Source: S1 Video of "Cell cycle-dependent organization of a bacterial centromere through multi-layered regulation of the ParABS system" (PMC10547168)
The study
The authors examine the chromosome-segregation system ParABS in B. bacteriovorus, a predatory bacterium that grows and copies its chromosome several times inside another bacterium. They follow where the proteins ParA and ParB are, and how much of each is present. ParB is a DNA-binding protein that recognises parS sites near the chromosomal replication origin.

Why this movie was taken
To follow ParB in live predators during a predation cycle. The predator makes ParB fused to msfGFP as a single copy from its native chromosomal locus. It was mixed with E. coli prey; the infected, rounded prey is called a bdelloplast. Single panel: overlay of phase contrast (grey) and ParB-msfGFP fluorescence (shown in magenta). Cells were on an agarose pad at 27°C. The clock gives minutes after mixing predator and prey, from 60 to 772 min, one frame every 8 min. The scale bar is probably 1 µm, as in the matching figure.

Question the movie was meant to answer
Where is the ParB signal in the predator, and does its distribution or brightness change over the predation cycle?

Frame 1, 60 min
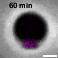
A *Bdellovibrio* predator has turned an *E. coli* cell into a bdelloplast, with the prey's normal rod rounded into a dark sphere roughly 2.4 µm across. In this species the predator is known to enter the prey periplasm, digest the host contents, and grow as a non-dividing filament while its chromosome is copied several times. The filament then divides into several daughters at once, which break out. Each new origin must therefore be separated and allotted to a future daughter. ParB normally binds parS near the origin, spreads onto neighbouring DNA as a dense complex that appears as a focus, and is moved by ParA. Because ParB-msfGFP comes from its native locus, its brightness tracks ParB abundance, while any foci would mark clustering at origins.

At 60 min, ParB-msfGFP occupies one broad, soft patch about 1 µm wide at the bdelloplast edge, and the rest of the prey has little signal. The single patch probably marks one predator lodged against the prey envelope, before visible filament growth. No sharp focus stands out, so ParB may still be dispersed through the predator, but blur or a tilted cell could hide a focus. The prey outline already bulges there by about 0.2 µm over a width of about 1 µm, so the predator's body probably distends the envelope, although this alone does not prove complete entry.

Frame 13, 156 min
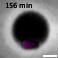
The predator is still in an early, non-elongating stage. ParB-msfGFP stays in one patch at the same place on the bdelloplast edge, with no second patch or extending filament, so no separation of origins is visible. The bulge that already marked this place at 60 min persists, about 0.2 µm beyond the neighbouring envelope and just over 1 µm wide, probably the predator's body pressing the envelope out. Its persistence fits a predator settled there, although it still does not prove complete entry.

ParB fluorescence falls by almost half by about 92 min, then varies without a clear trend. ParB may be diluted or turned over faster than it is made, but bleaching or a focus change could dim it too. At 156 min the signal is stronger on one side of the bulge, yet it was more even at 140 min, so this is not secure evidence of a focus forming. The bdelloplast widens slightly, to roughly 2.5 µm, mostly early on; this may be mild swelling or focus.

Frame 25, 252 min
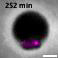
The predator now gathers ParB into a single compact cluster, probably as ParB loads onto parS and spreads along origin-proximal DNA at the start of its chromosome-copying phase. Until about 204 min ParB-msfGFP stays diffuse and weighted to one side of the bulge. By 220 min a bright spot has appeared near the opposite end; it is strongest around 236 min and persists at 252 min, so it is not flicker. The earlier uneven signal was therefore not the start of this focus. In other work, attack-phase cells hold the origin near the invasive pole, so this end may be that pole, though polarity is not marked.

Fainter ParB still fills the rest of the predator, so newly made ParB probably contributes alongside clustering of existing molecules, although a shift in focal plane could add brightness. One spot means one origin or several unresolved ones; no separation is visible yet. The bulge widens to about 1.5 µm, perhaps early elongation, while the prey stays the same size.

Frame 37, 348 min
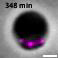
The predator is now separating copied origins while it elongates, so chromosome copying and segregation run alongside filament growth. One strong ParB cluster dominates until about 300 min, staying near its end. By 308 min a weaker cluster stands out near the opposite end, about 1 µm away, as expected if one copied origin crosses the cell; in other prey, the second ParB focus travels to the former flagellar pole (PMC10294633). At 324 min the brightness order briefly reverses, and by 332 min two bright clusters lie about 0.6 µm apart with faint signal still at the far end. At 348 min one bright central and two fainter end clusters are visible. The third could have come from either end cluster, because 8 min is too long to follow them. Three suggests origins are not duplicating in step, though some may be unresolved or out of focus.

ParA probably moves the ParB-bound origins apart, but ParA is not visible here. Summed ParB signal rises by more than half as clusters multiply, suggesting new ParB synthesis. ParB signal now spans roughly 2 µm, up from 1.5, and curves along the prey envelope; the bulge merges into a smoother outline, consistent with a filament lying inside the prey. No division is visible.

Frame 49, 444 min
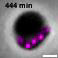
The predator is adding origins and spacing them along its growing filament, so replication and segregation continue without visible division. The central ParB cluster gives way to a bright streak at 380 min and two adjacent clusters at 388 min, about 0.4 µm apart, which stand 0.65 µm apart by 412 min. With the end clusters, that makes four; about five are visible at 428 and 444 min. This fits one origin duplicating at a time, as an odd number of copies does not require synchronous doubling, although overlapping or out-of-focus origins could alter the count.

The end clusters move from roughly 1.3 to 2.4 µm apart along the arc, with neighbours now about 0.55–0.65 µm apart. Filament growth probably combines with ParA-driven movement to create this spacing. Dimmer end clusters may hold less ParB or lie out of focus.

From about 404 min, one filament end pushes the envelope outward, and the bulge advances round the prey as the end moves on. The dense prey contents retreat from the filament's inner side, consistent with digestion or displacement.

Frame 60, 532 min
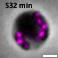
The predator keeps elongating and adding origins while confined inside the prey. To about 500 min, one arm of the filament straightens and pushes along the envelope, flattening that side and leaving a notch beside its tip. By 508 min it has bent back and the bdelloplast is rounder, so the envelope probably constrains the growing filament into a curve.

ParB clusters shift along this arm by 476 min, leaving a wider gap to the cluster at the other end. Between 500 and 508 min a bright cluster at the base of the arm disappears, a second appears at the other end, and a pale zone opens between the two. So much change within 8 min is better explained by the filament shifting or bending than by growth. Three clusters lie at that end by 532 min, with four in the long arm: roughly seven, up from five. New duplications probably contribute, but bending could also bring hidden origins into focus.

The pale zone could be an early division, but the filament more likely loops out of focus there, as no row of constrictions is visible. The clearing and the greyer prey margin fit continued digestion of prey contents.

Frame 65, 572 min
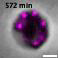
The predator filament is turning inside the bdelloplast as one body, with no visible division. ParB clusters hold fairly steady positions on one arm until about 556 min, then move round the envelope by roughly 0.3–0.6 µm by 564 min and by another 0.8 µm by 572 min. The opposite arm's clusters and tip advance in the same direction, though less far. This is too fast and coordinated for growth or ParA-driven segregation alone; the filament is probably sliding, or the whole bdelloplast is rolling.

The pale zone moves with the arms and widens as one end withdraws, so it is probably prey space emptied by digestion between the two filament ends. The arms more likely join around the other side, where clusters now appear, than through an out-of-focus loop across the gap as I suggested earlier.

About four to six ParB clusters are resolved from frame to frame, so the seven at 532 min may not all be separate origins. Clusters disappearing and reappearing within 8 min more likely reflects focus than origin loss, so new duplication cannot be judged here.

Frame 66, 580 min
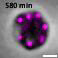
The predator filament keeps turning within the bdelloplast in the same direction, now reaching most of the way round it, with no visible division. ParB clusters have shifted around the envelope, and one now lies where the pale, emptied prey space was, with denser material behind it. The gap between the filament ends narrows from about 1.6 to 1.2 µm, measured between end clusters. If each cluster moved the shorter way, the shift is about 0.2–0.4 µm. A shift of one whole cluster spacing would look similar, so speed is uncertain.

About seven distinct clusters are visible, mostly 0.6–0.9 µm apart. That strengthens the count of seven at 532 min, which I doubted at 572 min. The extra cluster was more likely hidden or out of focus than made by duplication within 8 min. Such regular spacing is what ParA-driven segregation should produce if each future daughter receives an origin, and an odd number again argues against strict synchronous doubling.

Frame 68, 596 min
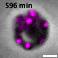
The predator filament has stopped turning as one body and now buckles against the prey envelope, as if outgrowing the space. By 588 min one segment pushes outward, and by 596 min it forms a clear bulge with a notch on either side. Two neighbouring ParB clusters there swing from lying along the envelope to pointing outward, yet stay about 0.6 µm apart, so the segment probably reorients with its origins held in place. On the opposite side, two clusters draw slightly together, which a simple rotation would not produce.

The notches could mark daughters beginning to separate, but a bent filament explains them equally well, and no regular constrictions are visible.

Dense material now closes the gap at the envelope, and the pale emptied space lies inside the ring, so it no longer marks only the space between filament ends. Five clusters are bright. Two others fade, more likely by tilting out of focus than by ParB leaving the origins, so the count of seven may still hold.

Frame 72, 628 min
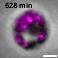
The predator filament relaxes from its buckle, and by 620–628 min some of its ParB appears to be leaving compact clusters. The bulge and notches flatten by 604–612 min, favouring a bent filament over daughters separating at 596 min. About eight ParB clusters are then visible, so seven was probably an undercount or another origin has duplicated. One outer cluster is replaced by two, about 0.4 and then 0.75 µm apart, which fits segregation, though tilting could also reveal a hidden origin.

From 620 min, broad ParB signal fills one side of the filament, and by 628 min clusters near the opposite side also soften. ParB may be starting to disperse from parS as chromosome copying ends, but tilt, defocus or movement during exposure could blur foci; several persist, so release is not complete.

The pale interior widens to about 1 µm, consistent with further prey digestion or filament rearrangement. No clear division or release is visible.

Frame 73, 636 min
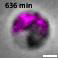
The predator's contents rearrange abruptly within 8 min, probably because the filament has divided or is dividing and its daughters can shift independently inside the prey. The ring of spaced ParB clusters breaks up. Nearly nine-tenths of the ParB-msfGFP now lies in a broad arc along one half of the bdelloplast, brightest in a patch about 1 µm wide that holds roughly a third of it, with a distinct cluster about 1 µm away. The clusters on the opposite side have gone. Rotation of an intact ring would not produce this, although a collapsing or tilting filament could; no septa or separate cells are resolved.

Summed ParB signal rises by about a tenth, so ParB has moved rather than been lost. The share held in compact clusters has fallen by about 40% since 604 min, continuing the softening seen at 620–628 min. ParB leaving parS would do this, but the patch is also very bright, which fits overlapping predator segments or daughters moving during exposure, and these too would blend foci.

The pale, emptied space now reaches the envelope, whose faint round outline persists, so release is not evident. Dark material with little ParB beside it may be prey remnant or an out-of-focus predator segment.

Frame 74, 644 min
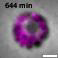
The predator has most likely divided into several daughters that are now redistributing inside the prey. Within 8 min the crowded arc breaks up, and ParB-msfGFP-bearing material again surrounds the interior, filling the side that was pale and empty. The outer margin there is now scalloped, with about three dark lobes roughly 0.5–0.6 µm apart, which probably are the ends of separate daughters; an intact, smoothly curved filament explains this less well. No septa are resolved, so a tightly folded filament remains possible.

ParB is now mostly diffuse, with only weak local maxima instead of the earlier row of compact clusters. Its peak brightness falls by about a third, but its summed signal is unchanged and covers about 30% more area, so ParB has spread out rather than been lost or bleached. Overlapping segments moving apart explains part of this. Because the signal stays diffuse after they spread, dispersal of ParB from parS gains support, though daughters moving during exposure would also blur foci.

The grey centre, about 0.8 µm wide and nearly free of ParB, may be emptied prey space or residual contents. The group stays within about 2.5 µm, so no daughter has visibly escaped.

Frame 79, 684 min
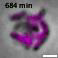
The predator has now divided into separate rod-shaped daughters, which are breaking out of the prey, confirming the division inferred at 644 min. The group stays compact and round until 652 min, but by 660 min cells push beyond the former prey outline, so the envelope has probably been breached. In other work, predators lyse the spent prey envelope with secreted enzymes; lysis itself is not resolved here.

A daughter about 1.2 µm long and 0.4 µm wide stands out at 676 min. By 684 min its position is empty and another rod lies nearly free elsewhere, while several cell ends point outward from the cluster. Such rearrangement within 8 min fits actively moving daughters, probably gliding, though loss of confinement could contribute.

ParB-msfGFP is diffuse and fairly dim in the isolated rods, without an evident focus, resembling the early predator. This strengthens the case for ParB leaving parS clusters, although motion blur remains possible. Brighter areas are probably overlapping daughters, and the ParB-poor grey material between them prey remnant.

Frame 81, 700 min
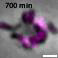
The daughters are now dispersing from the spent prey as separate cells. At 692 min rods splay outward from the group; by 700 min one is well clear on one side, a second has separated on the opposite side, and the rest still crowd around ParB-poor grey material, probably prey remnant. About seven or eight cell bodies or ends can be made out, compatible with the seven to eight ParB clusters seen before division, but overlap prevents a firm match of one origin per daughter.

The brightest ParB-msfGFP patches at 692 and 700 min have little or no dark cell beneath them, while some nearby cells look almost unlabelled. Daughters probably moved between the phase and fluorescence exposures, so I would no longer attribute all bright areas to overlap, or read the dark cells as lacking ParB. This favours active motility over passive drift.

The two separated rods show fairly dim ParB without a clear focus, consistent with its dispersal after chromosome copying, although movement could also blur a focus.

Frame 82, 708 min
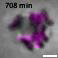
The daughters keep reshuffling around the spent prey, and some have probably left. Both rods that stood clear at 700 min are gone from those positions. A different or returning rod, about 1.2 µm long, now lies apart across the ParB-poor grey material, but individuals cannot be followed across 8 min. Most other daughters crowd along the opposite side of that material, with several ends pointing outward. They no longer ring it, which fits a prey remnant that no longer confines them.

ParB-msfGFP again extends beyond the dark cell bodies, and its offset points a different way from that at 700 min. Fixed misalignment between channels would not do this, so movement between exposures gains support. These patches look brightest partly because no dark cell lies beneath them, so they are not evidence of more ParB.

The separated rod carries only dim ParB with no clear focus, as expected if the protein remains dispersed in newly released predators, although blur could still hide clusters.

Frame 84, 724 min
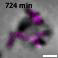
The daughters keep leaving the prey remnant, and one now gives the clearest view yet of ParB after division. At 716 min a rod at least 1.2 µm long lies fully outside the group. At 724 min a rod of similar size touches the group's edge about 0.6 µm away; it may be the same cell or another. Its diffuse ParB-msfGFP covers the dark body closely, so it probably moved little between exposures. Motion blur is therefore a weaker explanation for the missing focus, favouring ParB dispersed through the daughter, although a small or out-of-focus cluster could escape notice.

Other daughters still move: at 724 min a very dark cell beside the remnant lacks matching ParB, while an arc of ParB lies along another side with little dark cell beneath. The group thins into a few clumps around the grey material, whose persistence fits a spent prey remnant. Several daughters have probably departed, but overlap prevents a count.

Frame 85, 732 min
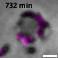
The daughters continue to abandon the prey remnant, and those that remain lie mostly along its rim. The rod at the group's edge at 724 min is gone from there, and a rod partly outside the view now lies about 0.8 µm farther out. It may be the same cell heading away, which would fit gliding, but 8 min is too long to confirm identity.

A compact dark body about 0.6 µm wide now sits just outside the group with almost no ParB. It is probably a daughter seen nearly end-on or one that moved between exposures, since bright ParB nearby has little dark cell beneath it.

Along the opposite flank, ParB-msfGFP overlaps the dark daughters well and stays fairly even, with only a weak maximum. This again favours dispersed ParB over blurred foci. The grey, ParB-poor material is more exposed as daughters thin out around it, supporting its reading as spent prey.

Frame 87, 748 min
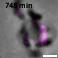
The daughters are still departing, and the few left shift around the remnant. At 740 min a rod stretches outward from the group beside a ParB-bright clump. By 748 min that arrangement is gone; a rod leaves the view on the same side, perhaps the same cell, and the rod lying apart at 732 min has left its place.

At 748 min ParB-msfGFP forms a band about 1.3 µm by 0.5 µm with almost no dark cell beneath it, while two or more very dark cells nearby carry little ParB. The band is daughter-sized, so it probably records a cell that moved between exposures; its uneven brightness is not good evidence of foci. A well-matched daughter on the opposite flank has dim, diffuse ParB, again favouring dispersal.

The compact dark body keeps roughly its position relative to the grey remnant, and still lacks ParB through 748 min. That weakens my reading of it as a daughter; attached prey debris is now likelier.

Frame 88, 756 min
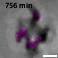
The daughters have rearranged again around the remnant, and fewer seem to move between exposures. The ParB band with no cell beneath it at 748 min is gone, as is the rod that was leaving the view. A very dark, nearly ParB-free cell lay at one end of the group at 748 min; a body in almost the same place now carries matching ParB-msfGFP. If it is the same daughter, it always contained ParB and had simply moved between exposures, but a replacement is possible.

About four clumps or cells remain. In three, ParB overlaps the dark bodies with uneven but broad signal and no compact cluster, which again favours dispersed ParB. The fourth, beside the remnant, is very dark and labelled mainly along one side, probably from movement. A small pale spot between cells lies over a bright gap, so it is not good evidence of a focus.

The compact dark body outside the group is fainter and now merges with a neighbouring daughter, leaving its identity open.

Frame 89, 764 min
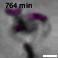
The daughters have left the flank of the prey remnant where they clumped at 756 min, apart from a rod farther out on that side, and most of those still in view lie apart as individual rods. Two rods, about 1.1 and 1.4 µm long, now lie on the other side, though 8 min is too long to tell whether they relocated or are different cells.

In both, ParB-msfGFP fills much of the body with only broad brightness differences and no compact cluster, again favouring dispersed ParB. The longer rod's signal extends past one end while its opposite tip is poorly labelled, so it probably moved along its long axis between exposures, as gliding would produce.

The rod farther out, leaving the view, is very dark with almost no ParB. Its slender shape suggests a predator that arrived between exposures rather than one lacking ParB.

A partly labelled daughter stays against the grey remnant. Faint arcs around it could be the emptied prey envelope, although phase halos could look similar.

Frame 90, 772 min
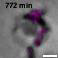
The daughters still come and go around the spent prey, leaving much of its grey, ParB-poor core exposed. The daughter pressed against that core at 764 min is gone, but about four or five bodies remain in view around or beyond it, and the ParB-msfGFP in view is about twice that at 764 min. Daughters therefore probably returned, or were better caught in both exposures, rather than all leaving. A faint rim about 2.5–2.7 µm across now surrounds the core even where no predator lies nearby. It matches the former bdelloplast's size, so an emptied prey envelope is now likelier than phase halos.

The slender rod leaving the view, nearly ParB-free at 764 min, has shifted only about 0.3 µm and now carries faint ParB-msfGFP. If it is the same cell, it never lacked ParB. Another rod, about 1.2 µm long, has signal along its length, stronger at both ends; uneven phase darkness or movement could produce this, so it is not secure evidence of foci. The brightest patch again extends beyond the dark bodies, probably from movement between exposures.

Across the cycle, ParB goes from diffuse to one cluster, then about seven or eight as the filament grows, and probably disperses again around division.

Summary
*Bdellovibrio* grows as a filament inside its prey, copies its chromosome several times, then divides into many daughters. ParB-msfGFP marks origins when it clusters on parS-proximal DNA. At 60 min one diffuse ParB patch lies at a small bulge on the edge of the rounded prey, and it stays diffuse until about 204 min. A single cluster appears by 220 min near one predator end. A second is distinct by 308 min, four by 388 min, about five by 428–444 min, and seven to eight by 532–628 min, as the filament elongates and curves along the prey envelope. ParA probably spaces the origins, though it is not visible here. Meanwhile the dense prey contents clear, consistent with digestion. The filament shifts at 500–508 min, turns at 556–580 min and buckles at 588–596 min. The cluster row breaks up at 636 min, and daughters are probably separate by 644 min. They push beyond the prey outline from 660 min, then disperse, leaving a grey core and a faint rim, probably the emptied envelope, by 772 min.

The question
ParB is in the predator throughout. Its distribution clearly changes, from diffuse (60–204 min) to one cluster (220–300 min) to several spaced clusters (308–628 min; see 532 min). It is probably diffuse again in daughters, best seen in the well-matched rod at 724 min; movement between exposures makes other late frames less reliable. Summed ParB signal dips by nearly half by 92 min, then rises about 18-fold to 652 min, mostly because the predator grows, while brightness per labelled area only about doubles. Local brightness is high at 636 min, where predator segments probably overlap. From 636 to 652 min the summed signal holds or rises slightly while compact clusters vanish, so ParB spreads out rather than being lost. The later fall mainly follows daughters leaving the view, although isolated daughters are dim. Unknown display scaling, bleaching and focus still limit these values as measures of abundance. The movie answers distribution clearly through growth, but late dispersal and abundance only partly.

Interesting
1. ParB is present but unclustered for over two hours after mixing, so clustering may be gated by access to parS, ParB activity or replication onset. In other work the attack-phase chromosome is highly compacted and relaxes as copying starts (PMC11318664), which makes access a candidate. The delay is clear in this one cell; its cause is a guess. Image ParB with labelled origins and replisomes, and test parS occupancy by ChIP at set times.

2. Cluster counts pass through three, five and probably seven, as expected from the sequential origin duplication known in this species, where ParB focus number matches daughter number (PMC10294633). I am moderately confident, as overlap and focus affect counts. Whether late rounds start at one or both filament ends cannot be told here. Track origins in 3D at shorter intervals, with a pole marker, and match final counts to daughters.

3. At 556–580 min ParB clusters move round the envelope together, before visible division. The filament may glide inside the prey, perhaps helping it pack or later escape, but the whole bdelloplast could have rolled. I have low to moderate confidence. Mark the prey envelope, image every few seconds, and compare gliding mutants if they can complete growth.

